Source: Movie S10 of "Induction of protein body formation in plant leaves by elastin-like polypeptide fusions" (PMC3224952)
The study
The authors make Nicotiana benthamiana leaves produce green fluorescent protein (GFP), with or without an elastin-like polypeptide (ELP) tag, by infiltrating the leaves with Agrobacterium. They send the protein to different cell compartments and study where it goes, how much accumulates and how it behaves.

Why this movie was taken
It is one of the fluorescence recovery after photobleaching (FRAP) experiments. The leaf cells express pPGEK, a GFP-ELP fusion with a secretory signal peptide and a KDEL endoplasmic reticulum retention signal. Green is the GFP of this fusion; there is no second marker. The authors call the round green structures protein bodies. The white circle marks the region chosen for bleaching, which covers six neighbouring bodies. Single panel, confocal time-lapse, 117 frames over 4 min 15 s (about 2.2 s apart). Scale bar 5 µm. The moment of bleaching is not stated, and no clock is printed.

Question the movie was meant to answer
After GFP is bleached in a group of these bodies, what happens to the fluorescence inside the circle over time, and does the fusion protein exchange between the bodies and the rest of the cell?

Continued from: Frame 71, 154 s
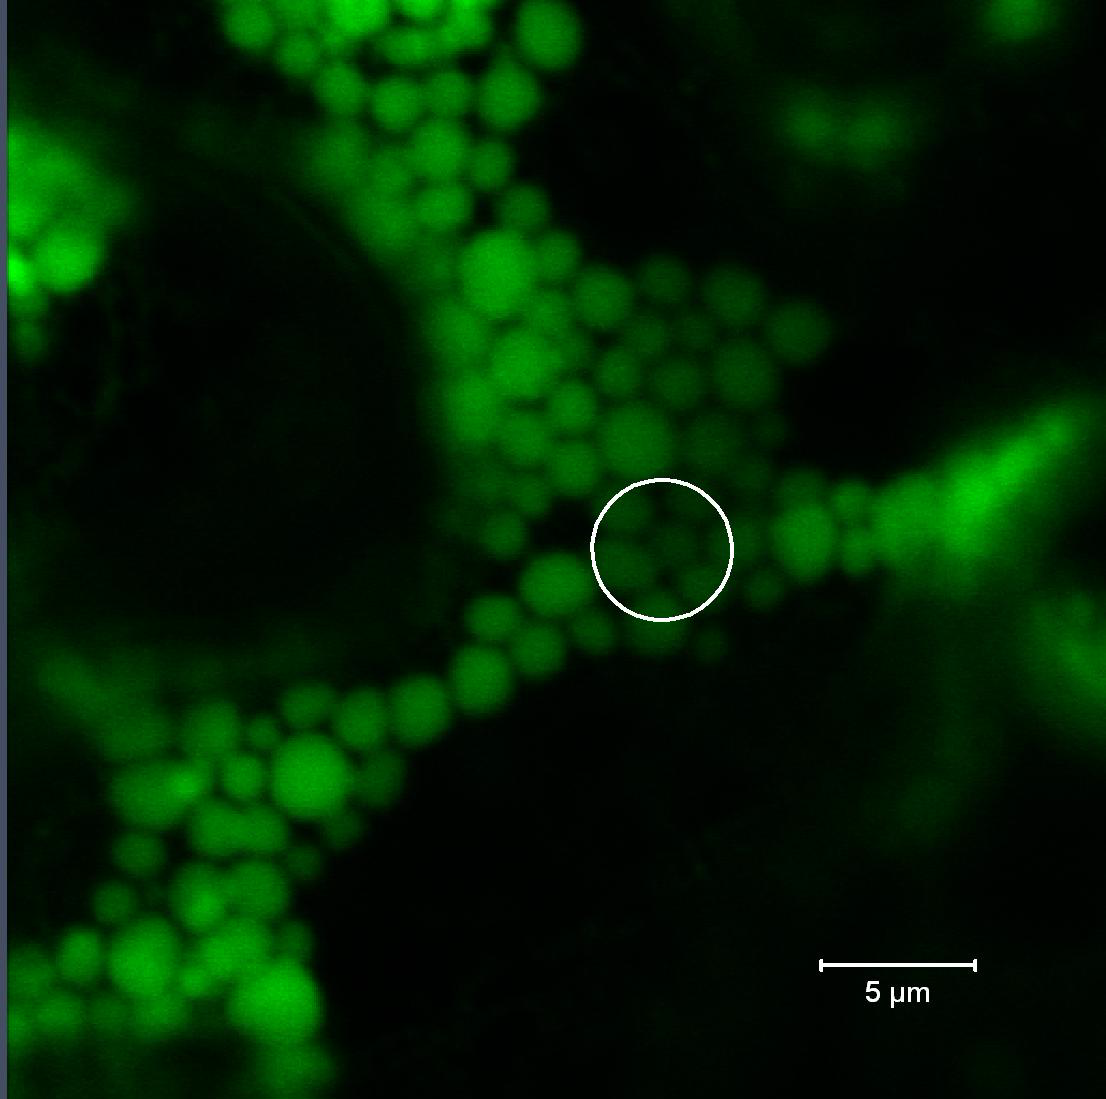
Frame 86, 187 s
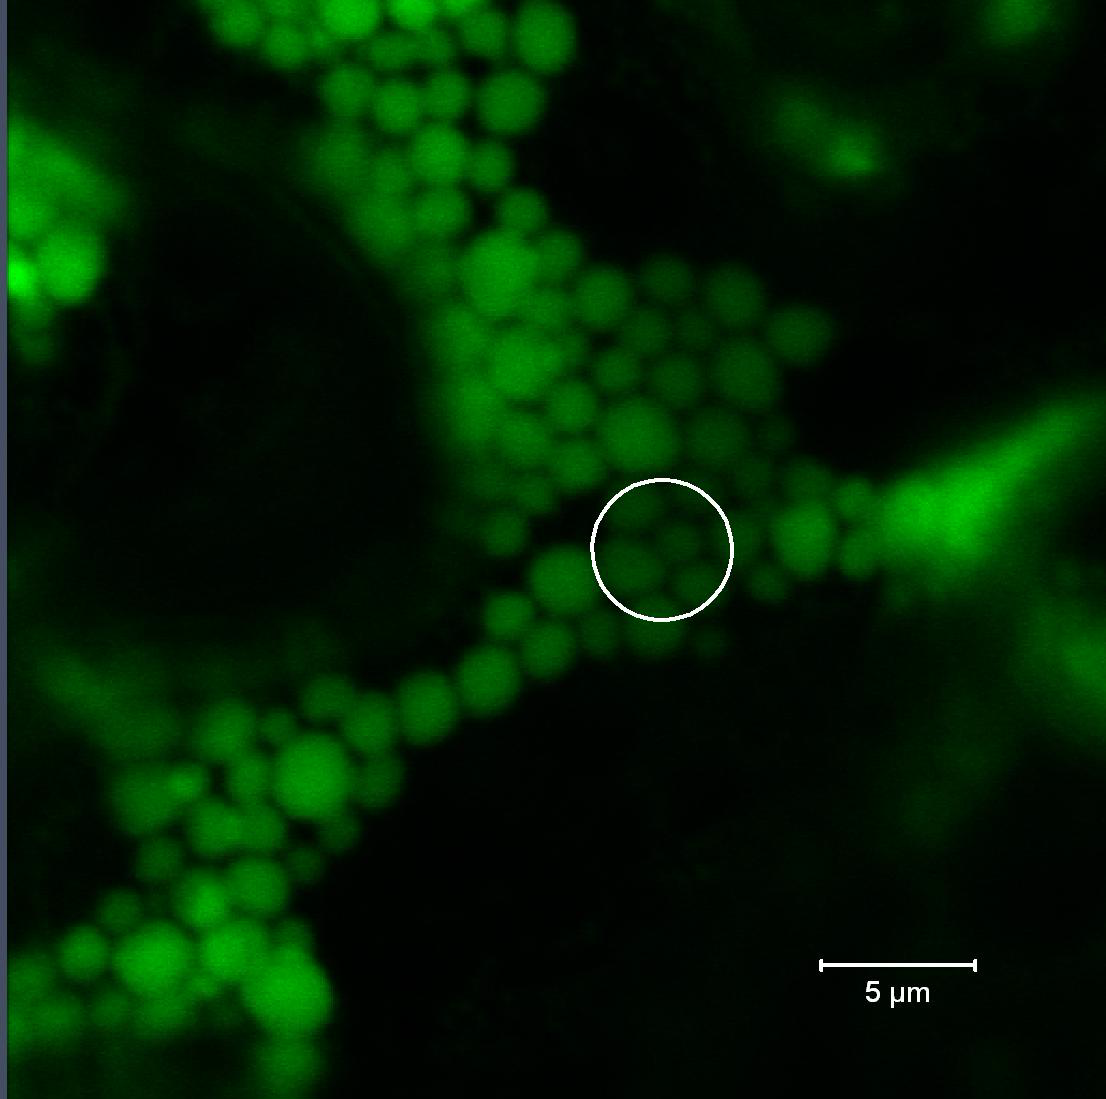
The bleached protein bodies now hold a substantial share of fluorescent fusion almost three minutes after bleaching. Their GFP signal barely rises as recorded, from about 36% to 37% of the pre-bleach level, but distant unbleached clusters lose about 8% in the same interval, so the corrected recovery grows from roughly 50% to 56%. A flat signal in a field that is fading suggests that incoming fusion at least balances imaging bleaching. The central body gains more clearly and begins to catch up with the others, which fits fusion spreading inward from body to body or along shared ER. Unbleached dim bodies just above have sharpened, so focus may account for some of the clearer outlines.

The chain below left keeps sliding toward the circle, by about 0.2 to 0.5 µm, but the bright body to the right moves only about 0.3 µm and across the strand, so the strand no longer moves as a unit. In the lower cluster, several small bodies shift 0.5 to 0.7 µm past a large one that hardly moves. A bright small body overlapping a larger neighbour becomes easier to tell apart, suggesting contact or overlap rather than fusion.

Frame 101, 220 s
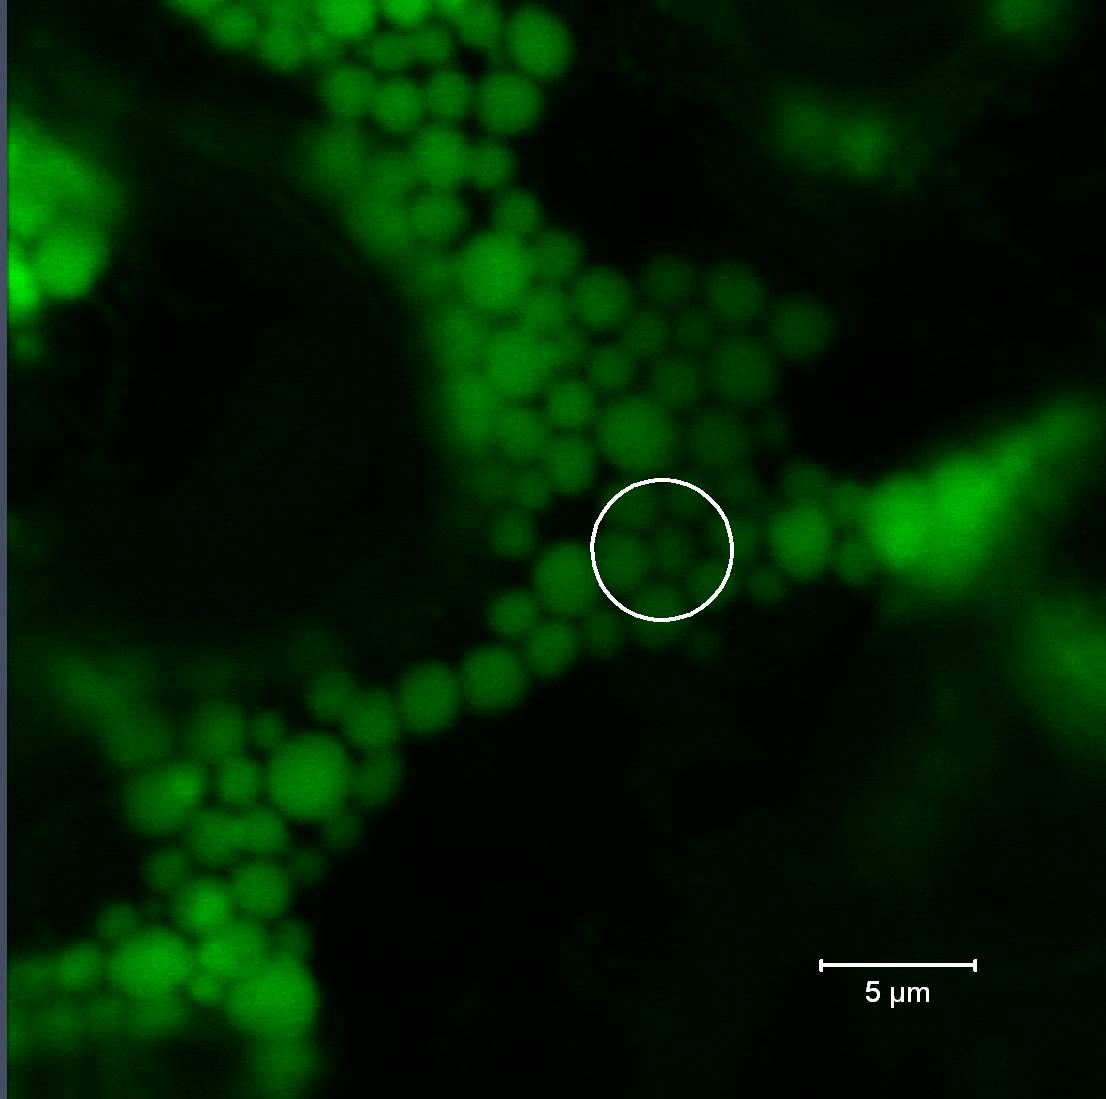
The bleached protein bodies keep exchanging protein over three minutes after bleaching: their GFP signal edges up to about 40% of the pre-bleach level although distant clusters fade by another 8%, a corrected recovery of roughly 65%. The left bleached body now has about three quarters of the fluorescence of the unbleached body touching the circle's left edge, against about two thirds at 187 s, so the contrast between them is closing. Whether fusion crosses at that contact or through the ER cannot be told here. In photoconversion experiments on similar GFP-ELP bodies, converted protein spread to neighbouring bodies within minutes, and to isolated ones linked only by ER (PMC4876836).

The bleached bodies also move: the central one and its left neighbour shift about 0.4 µm left while the lower right one moves about as far the other way. They stay round and separate, so they share protein without merging.

The bright mass to the right resolves into large round bodies, probably as they move into focus. In the lower cluster, the overlapping pair now shares one elongated outline but remains brighter at one end. Overlap or incomplete fusion is possible; mixed contents should look even, so complete fusion is not shown.

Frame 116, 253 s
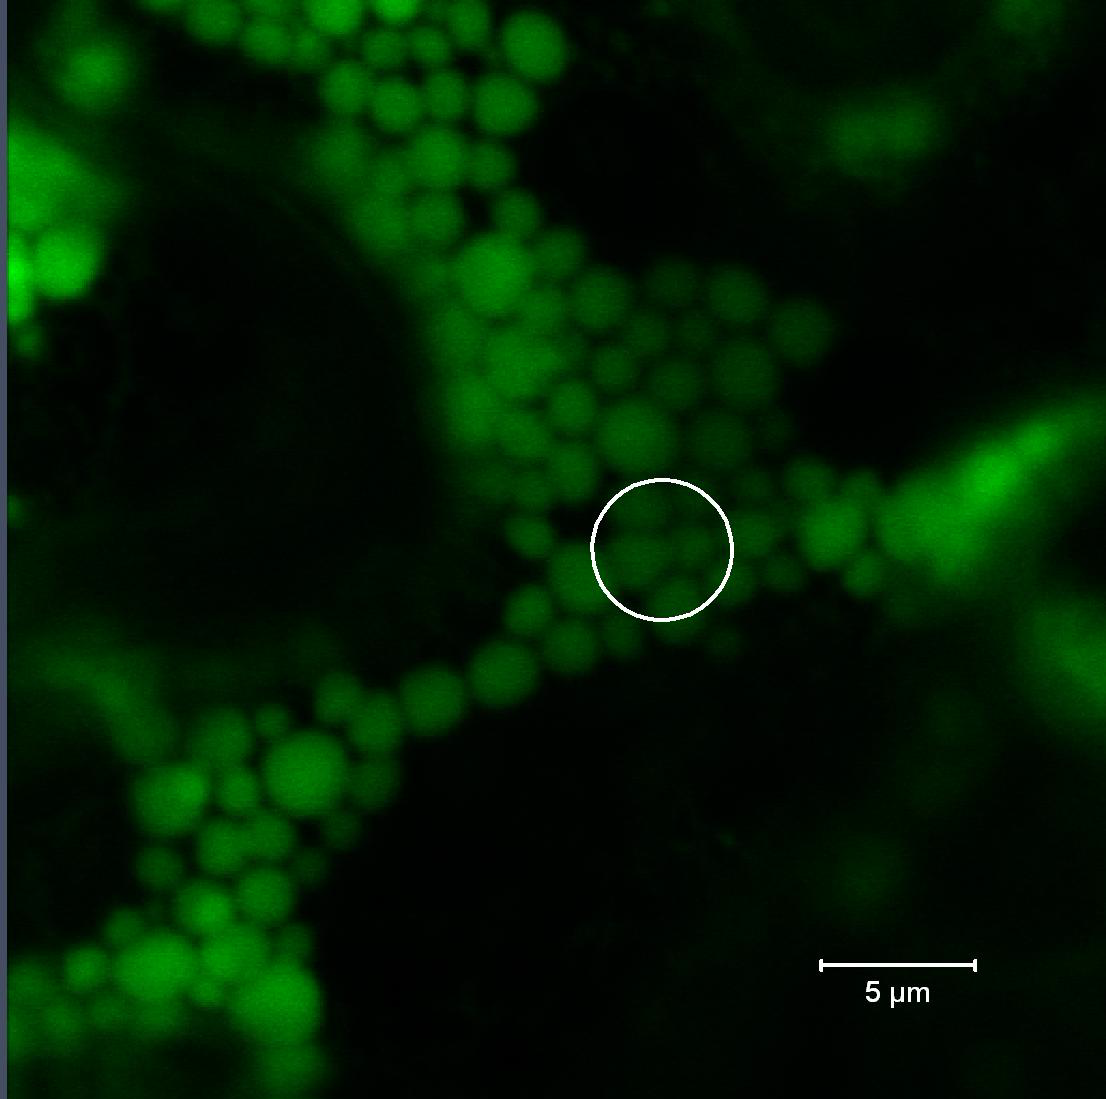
The bleached protein bodies end this interval with much of their fluorescence replaced, almost four minutes after bleaching. Their GFP signal stays near 40% of the pre-bleach level while distant clusters lose another 8%, so the corrected recovery reaches roughly 70%. The central body has now caught up with the others, and the bleached bodies average nearly four fifths of the fluorescence of nearby unbleached ones. Slow exchange of fusion, probably through the ER, explains this better than reversible GFP recovery, which should not be delayed in the middle of the group.

The strand of cytoplasm carries the bodies along: the central bleached body and its left neighbour move about 0.5 to 0.7 µm toward the bright body on the right, which itself moves about 0.9 µm away, while the chain below left follows by 0.3 to 0.8 µm. The right bleached body now lies mostly outside the circle and the lower right one straddles its edge, while the unbleached body at the left edge moves further in. The circle therefore no longer samples one fixed set of bodies, and recovery must be read body by body.

In the lower cluster, the overlapping pair looks rounder but is still brighter at one end, so fusion remains unproven.

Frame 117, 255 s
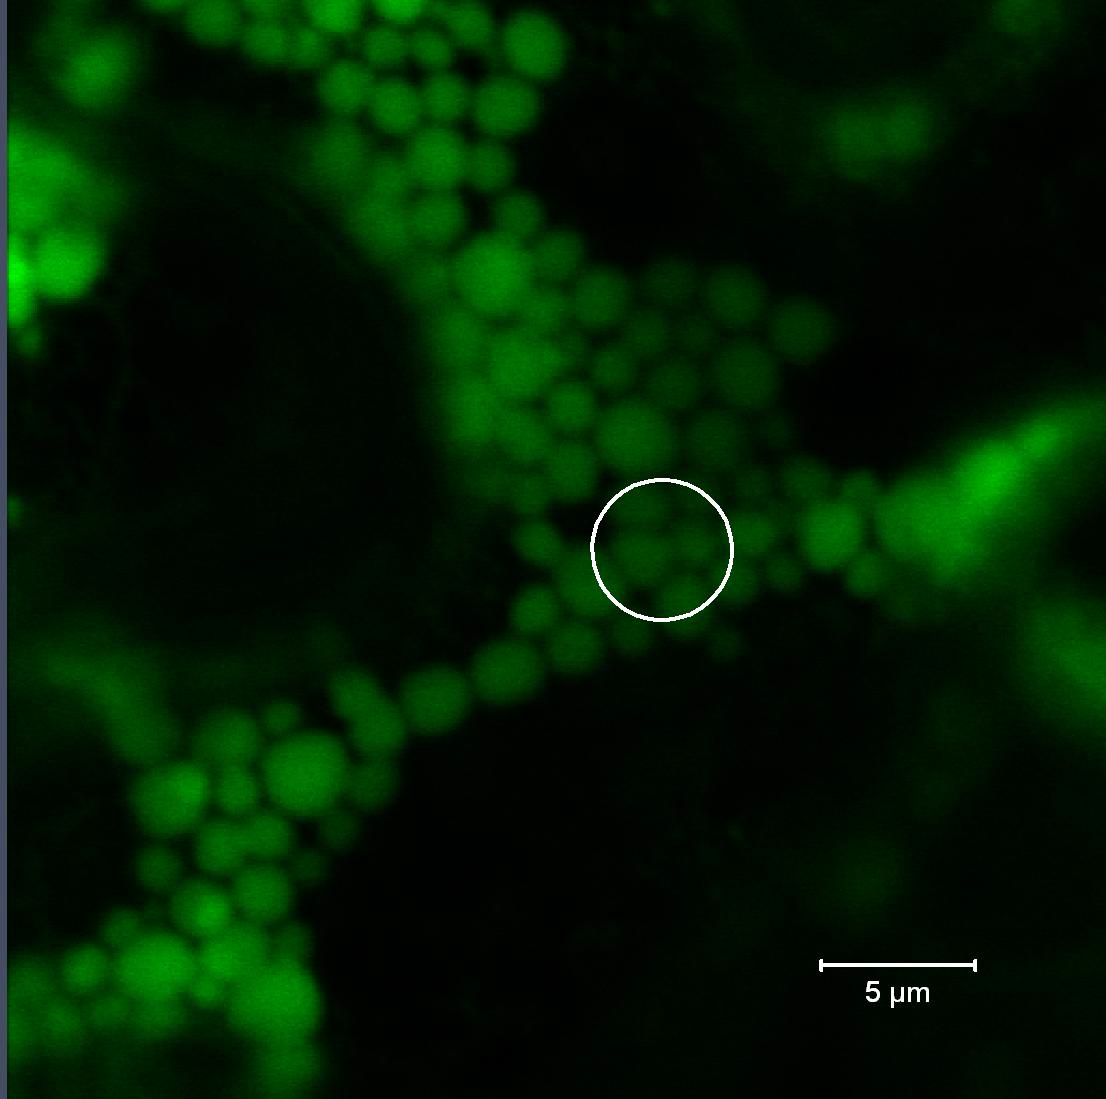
The bleached protein bodies show no jump in GFP fluorescence in this last 2 s, as expected for exchange that takes minutes; they finish as clear discs at about 40% of their pre-bleach signal in a field that has itself faded to little more than half. The cytoplasm around them is still moving: the unbleached body at the circle's left edge slides about 0.3 to 0.4 µm further in, and the chain below left follows by up to 0.2 µm. That is roughly 0.1 to 0.2 µm per second, slower than the mean 0.6 to 3 µm per second reported for organelles in this species (PMC4591342), so bodies are probably nudged along in a crowded strand. Signal at that edge is a neighbour arriving, not exchange.

Where the chain meets the lower cluster, one body moves about 0.4 µm against its neighbour, and the two now share an elongated, notched outline. Tight contact or overlap in depth explains this better than fusion, because the notch remains and no rounding follows before the movie ends.

Overall, the bodies travel and jostle as separate units while slowly sharing their protein; the route of that exchange is not shown.

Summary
The leaf cells hold the GFP-ELP fusion in crowded round protein bodies, whose contents glow throughout. Retention in the ER and association between ELP repeats probably concentrate it there; only a very faint mesh beside the clusters hints at ER. The six circled bodies were bleached between the 20 and 22 s frames, to about 8% of their fluorescence. It was lost from whole bodies, including the parts outside the circle.

Fluorescence then returned gradually in each separate body: about 18% of the pre-bleach level at 55 s, 27% at 88 s, 36% at 154 s and 40% at 220 to 253 s. Distant unbleached clusters faded to about 56% meanwhile. Corrected for this, recovery climbs without a clear plateau, to roughly 19, 31, 50, 65 and 70% at 55, 88, 154, 220 and 253 s.

Meanwhile the cytoplasm carried bodies along. One chain body travelled nearly 3 µm into the circle's lower edge, and two bleached bodies were carried to or past its right edge. Most bodies stayed round and distinct and no fusion was proven.

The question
The movie answers most of this. After near-complete bleaching, fluorescence inside the circle returns slowly and incompletely, still rising after almost four minutes once imaging bleaching is allowed for. Following each body rather than the circle excludes drifting neighbours as the main cause. Slow exchange of fusion with the rest of the cell is the best explanation. The central body lags and later catches up, and in another movie of this study a single bleached body, surrounded by unbleached ones, regains signal faster early on; both fit a supply from outside. Reversible GFP dimming acts within seconds in other cells (PMC4169462) and cannot readily explain a rise lasting minutes. Focus change may add a little, and new synthesis is not excluded.

The route is not shown here. In other work on GFP-ELP bodies, photoconverted protein spread to neighbouring bodies within minutes, and to isolated bodies connected only by ER (PMC4876836), so the ER is the likely path.

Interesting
First, unbleached bodies lost fluorescence in the bleaching step according to distance: roughly 20 to 35% beside the circle, about 10% at 5 to 7 µm, none far away. They could have given fusion to bodies being bleached, or stray light could have reached them. Their later extra dimming is weak evidence, because bodies near the circle were already fading faster before the bleach. I have low confidence in exchange as the cause. Repeating the bleach in fixed cells would separate the two.

Second, bodies cut by the circle darkened evenly at 22 s, outer halves included, yet refilled over minutes. Their fusion is probably mobile inside but slow to cross the boundary. My confidence is fairly high, because bleaching one spot in another movie of the study darkens a whole large body. Fast imaging after bleaching half a body would measure the mobility.

Third, the raft of dim bodies above and right of the circle moves less than 0.1 µm overall after bleaching while the chain slides 2 to 3 µm. Tethering or a separate, quieter cytoplasmic region could explain this. The study reports that latrunculin stops the bodies' travel, so a local lack of actin tracks is possible. Actin and ER markers would test it.

